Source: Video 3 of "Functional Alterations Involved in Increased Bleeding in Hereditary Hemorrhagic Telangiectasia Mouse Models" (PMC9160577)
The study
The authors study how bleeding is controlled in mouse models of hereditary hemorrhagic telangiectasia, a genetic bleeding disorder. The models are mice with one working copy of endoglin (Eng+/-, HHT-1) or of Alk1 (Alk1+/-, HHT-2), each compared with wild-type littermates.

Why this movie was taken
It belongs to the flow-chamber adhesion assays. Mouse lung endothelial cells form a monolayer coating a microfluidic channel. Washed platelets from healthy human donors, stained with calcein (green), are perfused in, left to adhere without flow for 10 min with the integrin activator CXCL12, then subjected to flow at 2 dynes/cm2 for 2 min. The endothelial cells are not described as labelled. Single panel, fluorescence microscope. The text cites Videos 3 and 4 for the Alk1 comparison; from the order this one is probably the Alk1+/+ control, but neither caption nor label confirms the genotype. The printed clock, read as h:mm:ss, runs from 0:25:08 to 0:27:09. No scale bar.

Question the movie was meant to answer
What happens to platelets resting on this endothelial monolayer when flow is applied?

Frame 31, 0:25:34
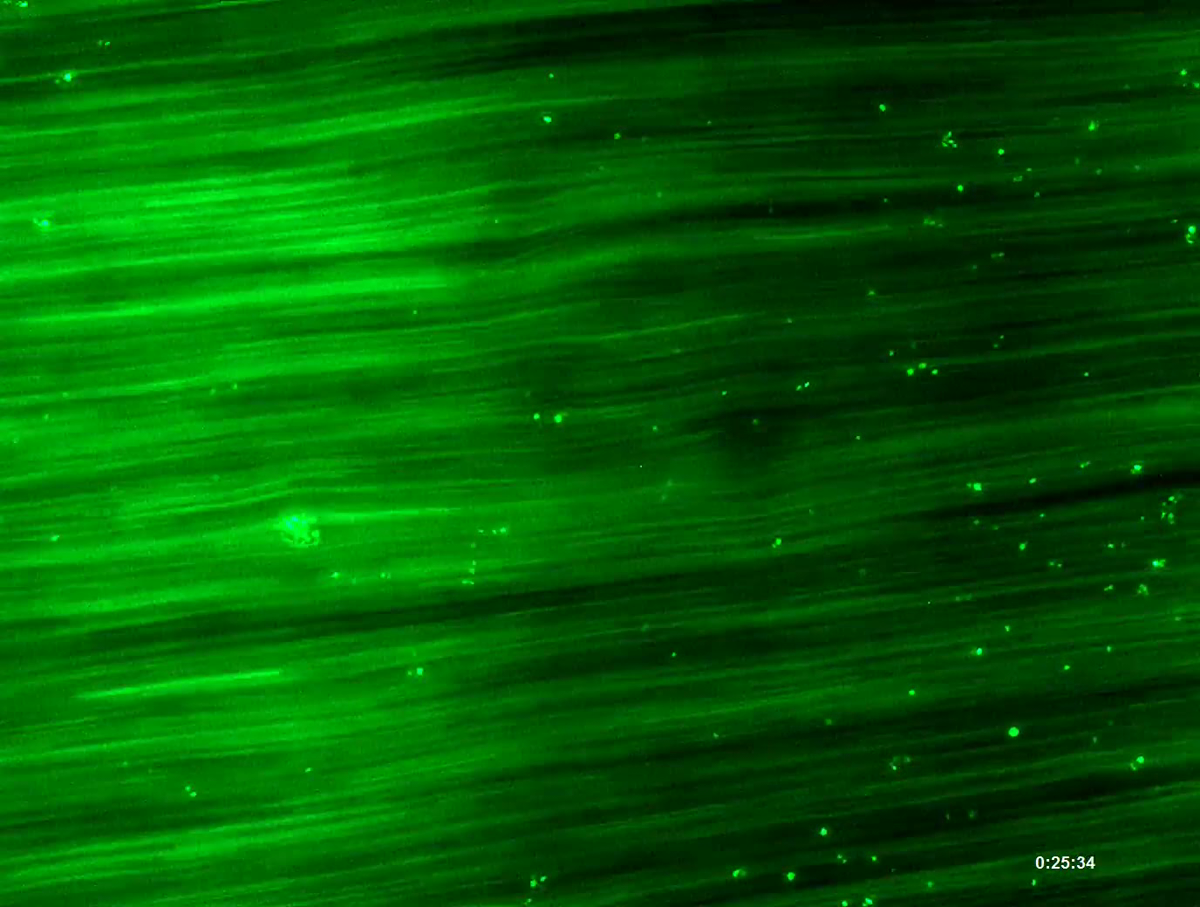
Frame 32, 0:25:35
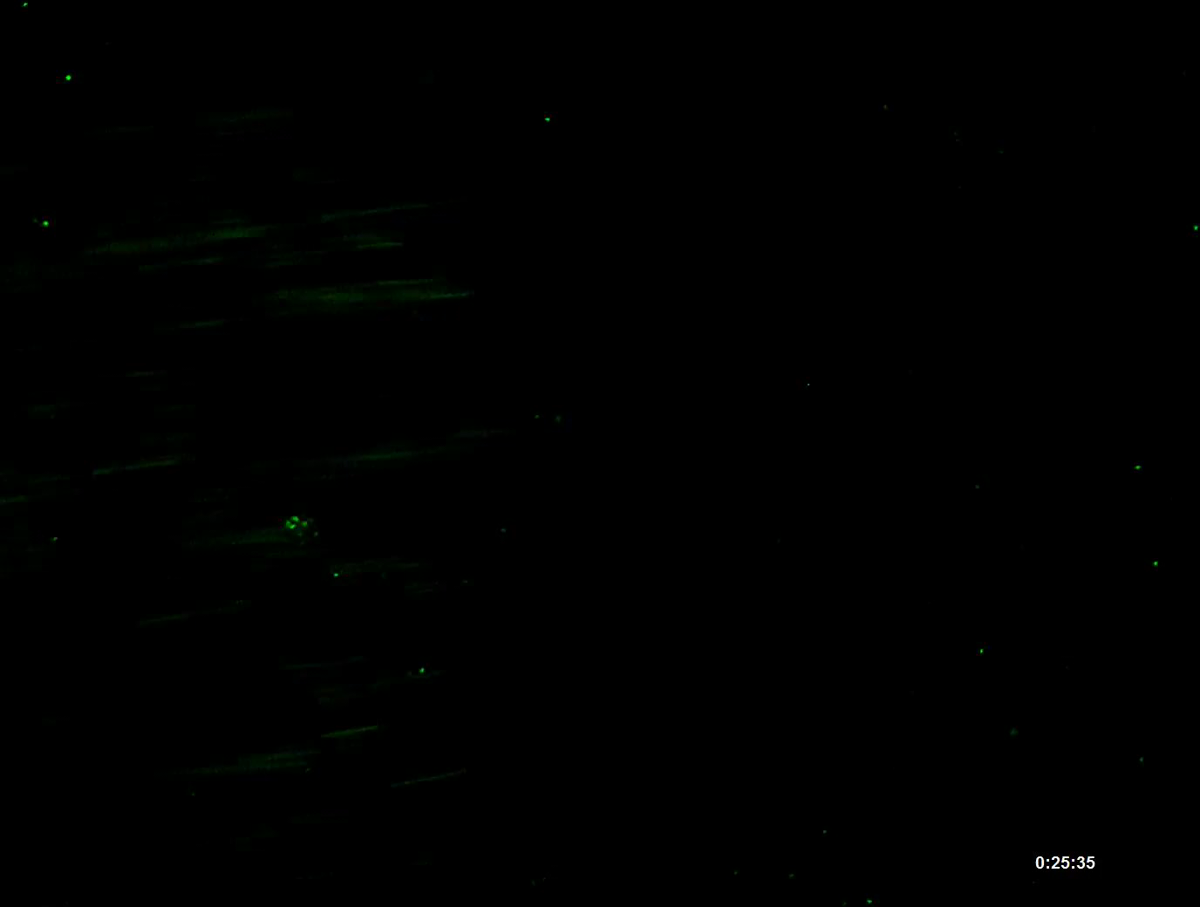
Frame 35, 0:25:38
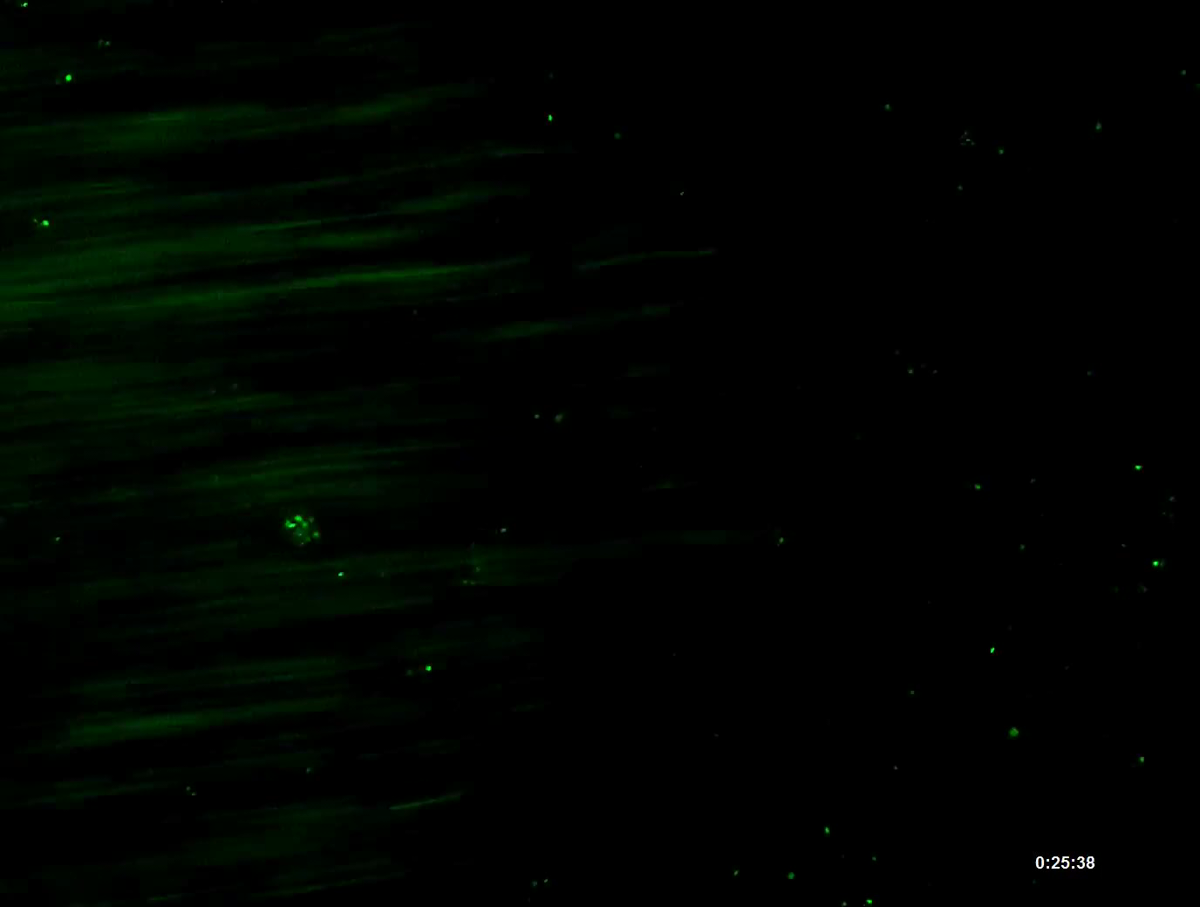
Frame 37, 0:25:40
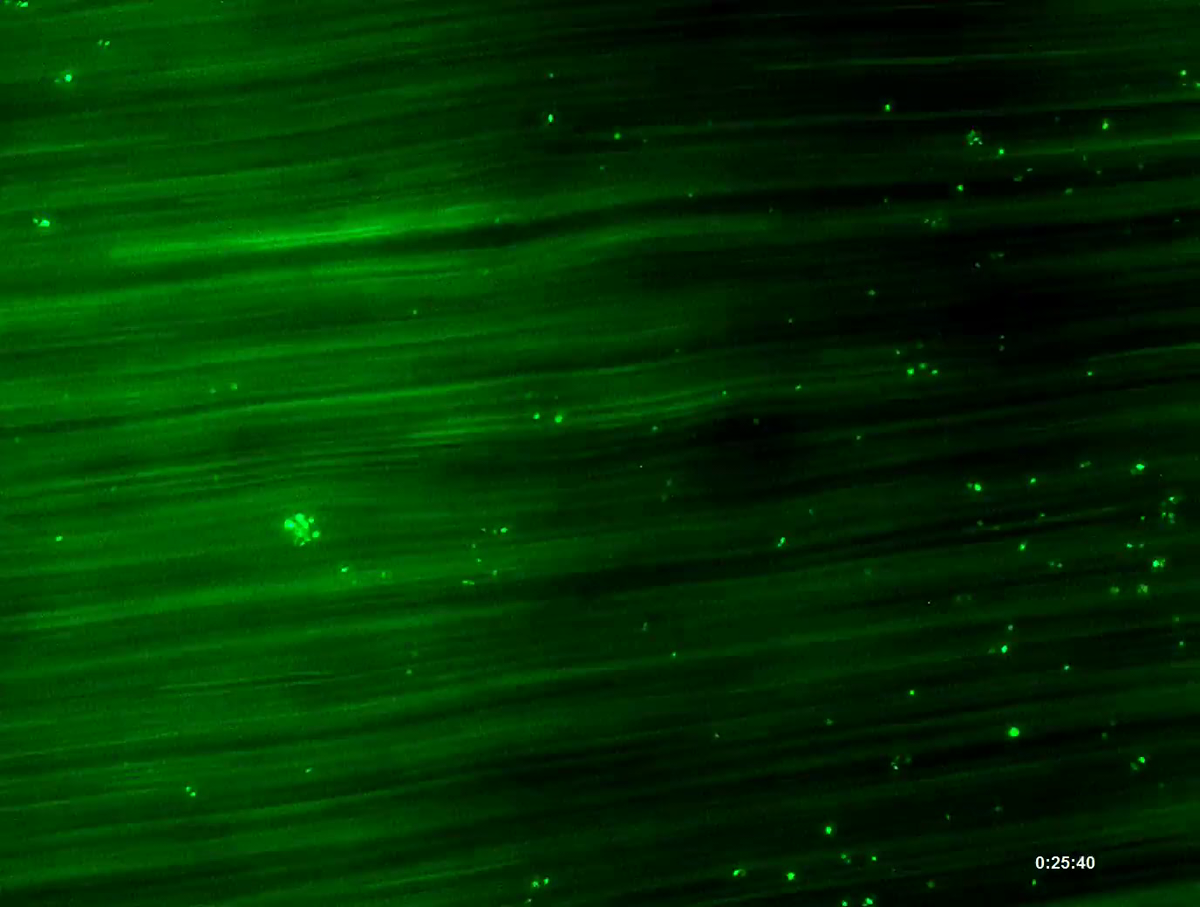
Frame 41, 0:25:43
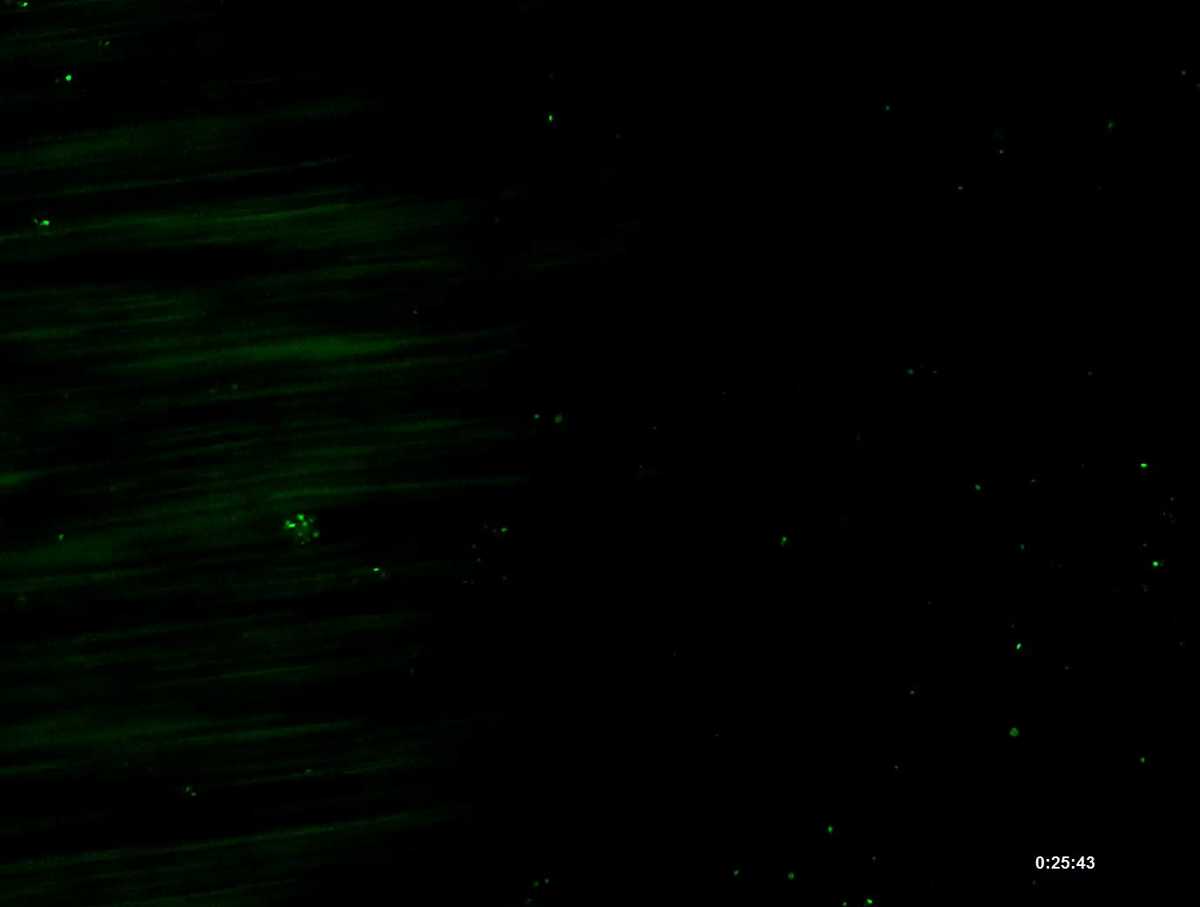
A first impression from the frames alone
A group of platelets lets go together, travels as one body, changes its arrangement and re-anchors. Seen: the group holds under full flow until about 0:25:25, then moves nearly a fifth of the field length, most of it by 0:25:50. It slows to stepwise creep and almost stops by about 0:26:37. Its members rearrange but stay together, while single neighbours stay fixed. Inference: the platelets may sit on an unlabelled carrier, such as a rounded endothelial cell or fragment rolling over the sheet. The weak point would then be the endothelial cell's own anchorage, not the platelet bond. Platelet-platelet links or a shared strand (von Willebrand factor or fibrinogen) are alternatives. The background describes adhesion and detachment of platelets only, so platelets leaving with their support would be counted wrongly.

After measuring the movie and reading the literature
Stuck platelet cluster slips downstream and re-sticks
When flow was turned on over a sheet of blood-vessel cells, one small cluster of stuck platelets let go together, changed shape as it moved almost a fifth of the field downstream and stuck again, and what joins its members could not be seen.

No test available here shows what holds this group together: the endothelium is unlabelled, there is no VWF stain, and about one frame per second is too slow to follow members. The one indirect test of a bulky carrier missed a visible obstacle and decides nothing. The first reader's carrier remains a possibility.

What is seen is one event. Platelets had rested on endothelium; flow removed most. One loose group of about five stayed, crept from about 0:25:22, let go abruptly at frames 23-24, travelled, and slowed to steps, covering 221 px or 18% of the field, 83% of it by 0:25:50. A platelet beside its path stayed still, so the field did not drift.

The contrast with fixed neighbours is weaker than reported. The end-point platelet had itself slid about 77 px before holding, and another neighbour about 20 px. Across the field 24 of 142 tracks, some of them pieces of this group, moved more than 10 px. Downstream creep is ordinary in this assay.

The group does keep its pattern while still and change it when it moves, though this rests on about three episodes. One partly fits a turn in the plane; another does not. Apparent tightening near frame 85 may be dim members dropping out. A flexible aggregate, or platelets on a strand, fits as well as a rolling cell, and I prefer it without proof.

Video 4 gives one comparable event in three other movies opened: three spots shift 73-78 px between consecutive frames and two then keep their gap for several frames. But the gap was larger before, shrank later, and in the next frame the leading spot paused while the others advanced. A new arrival may have triggered the jump. This supports coupling, not a rigid or elastic link. Of four groups examined, two travelled and two did not.

The paper does not describe this in the passages read. Supplementary Fig. S3C, Alk1+/- panel, seems by eye to match this movie, with an arrowhead by the moved group among platelets said to withstand drag. If so, an end-point picture counts a displaced group as resistant, and the movie is the heterozygote. The figure's arrow is opposite to the entering front.

Nearest opened paper: PMC5843676, same assay with end-point counting. What is left is a single case of group slipping and re-sticking, of a kind expected from known rolling and VWF-linked aggregates. A membrane dye, VWF stain and faster imaging would settle the carrier.

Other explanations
(a) Rounded endothelial cell rolling, about 15%. For: motion is coupled to rearrangement; some members look blurred at frames 74-84; another group, near (303,530), is a ring around diffuse glow about 25 px wide. Against: part of one change fits an in-plane turn; the S3C phase overlay shows no bright round body at the end position, at very low resolution. Flow shadow uninformative: group 0.90, singles 1.00 +/- 0.11, visible obstacle only 0.92.
(b) Independent platelets sharing a lane, about 22%. For: singles creep downstream too, including two neighbours; the gap in Video 4 changes with time; members in Video 3 were not tracked singly. Against: joint release and joint stops.
(c) Stage drift, splice or decoding artefact, under 3%: still platelets in the same frames.
(d) Upstream motion, as the leftward arrow in Fig. S3 implies, under 3%: the front enters left to right. Against my reading: streak cross-correlation leaned weakly leftward in three movies, and streak pairing was balanced.

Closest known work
Nearest opened: PMC5843676 (keyword passages), the earlier version of this assay by calcein-labelled platelets, 10 min static then 2 dynes/cm2 for 2 min, on human endothelium. Same: assay, counting of platelets left after flow; it discusses platelet rolling, firm adhesion and VWF from cultured endothelium. Left as new: one description of a group that slips and re-sticks within the counted period. PMC8268423 (keyword passages): says endothelial cells can detach in response to platelets in co-culture; its own assays are static and without endothelium, and show no platelets riding on a cell. Abstracts only: PMC8652131, endothelial VWF strings recruit platelets; PMC7488753, VWF-mediated platelet aggregates under flow.

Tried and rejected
Flow shadow for a bulky carrier: positive control failed. Streak pairing for flow direction: balanced. Streak cross-correlation: weakly leftward in three movies, outweighed by the advancing front in this movie and by weak rightward onset shifts in Videos 1 and 2. Automatic linking broke the group's track, so it was hand-seeded. Individual leading/trailing exchange: not possible at about 1 frame/s. Dropped from my first draft: the claims of elastic coupling and of compaction, which lacked a still-neighbour control and a dimming control. Downstream bias of all movers (>10 px downstream against upstream: 11/0, 8/2, 8/0, 6/0 in Videos 3, 1, 2, 4) shows ordinary creep, which speaks against the group being special.

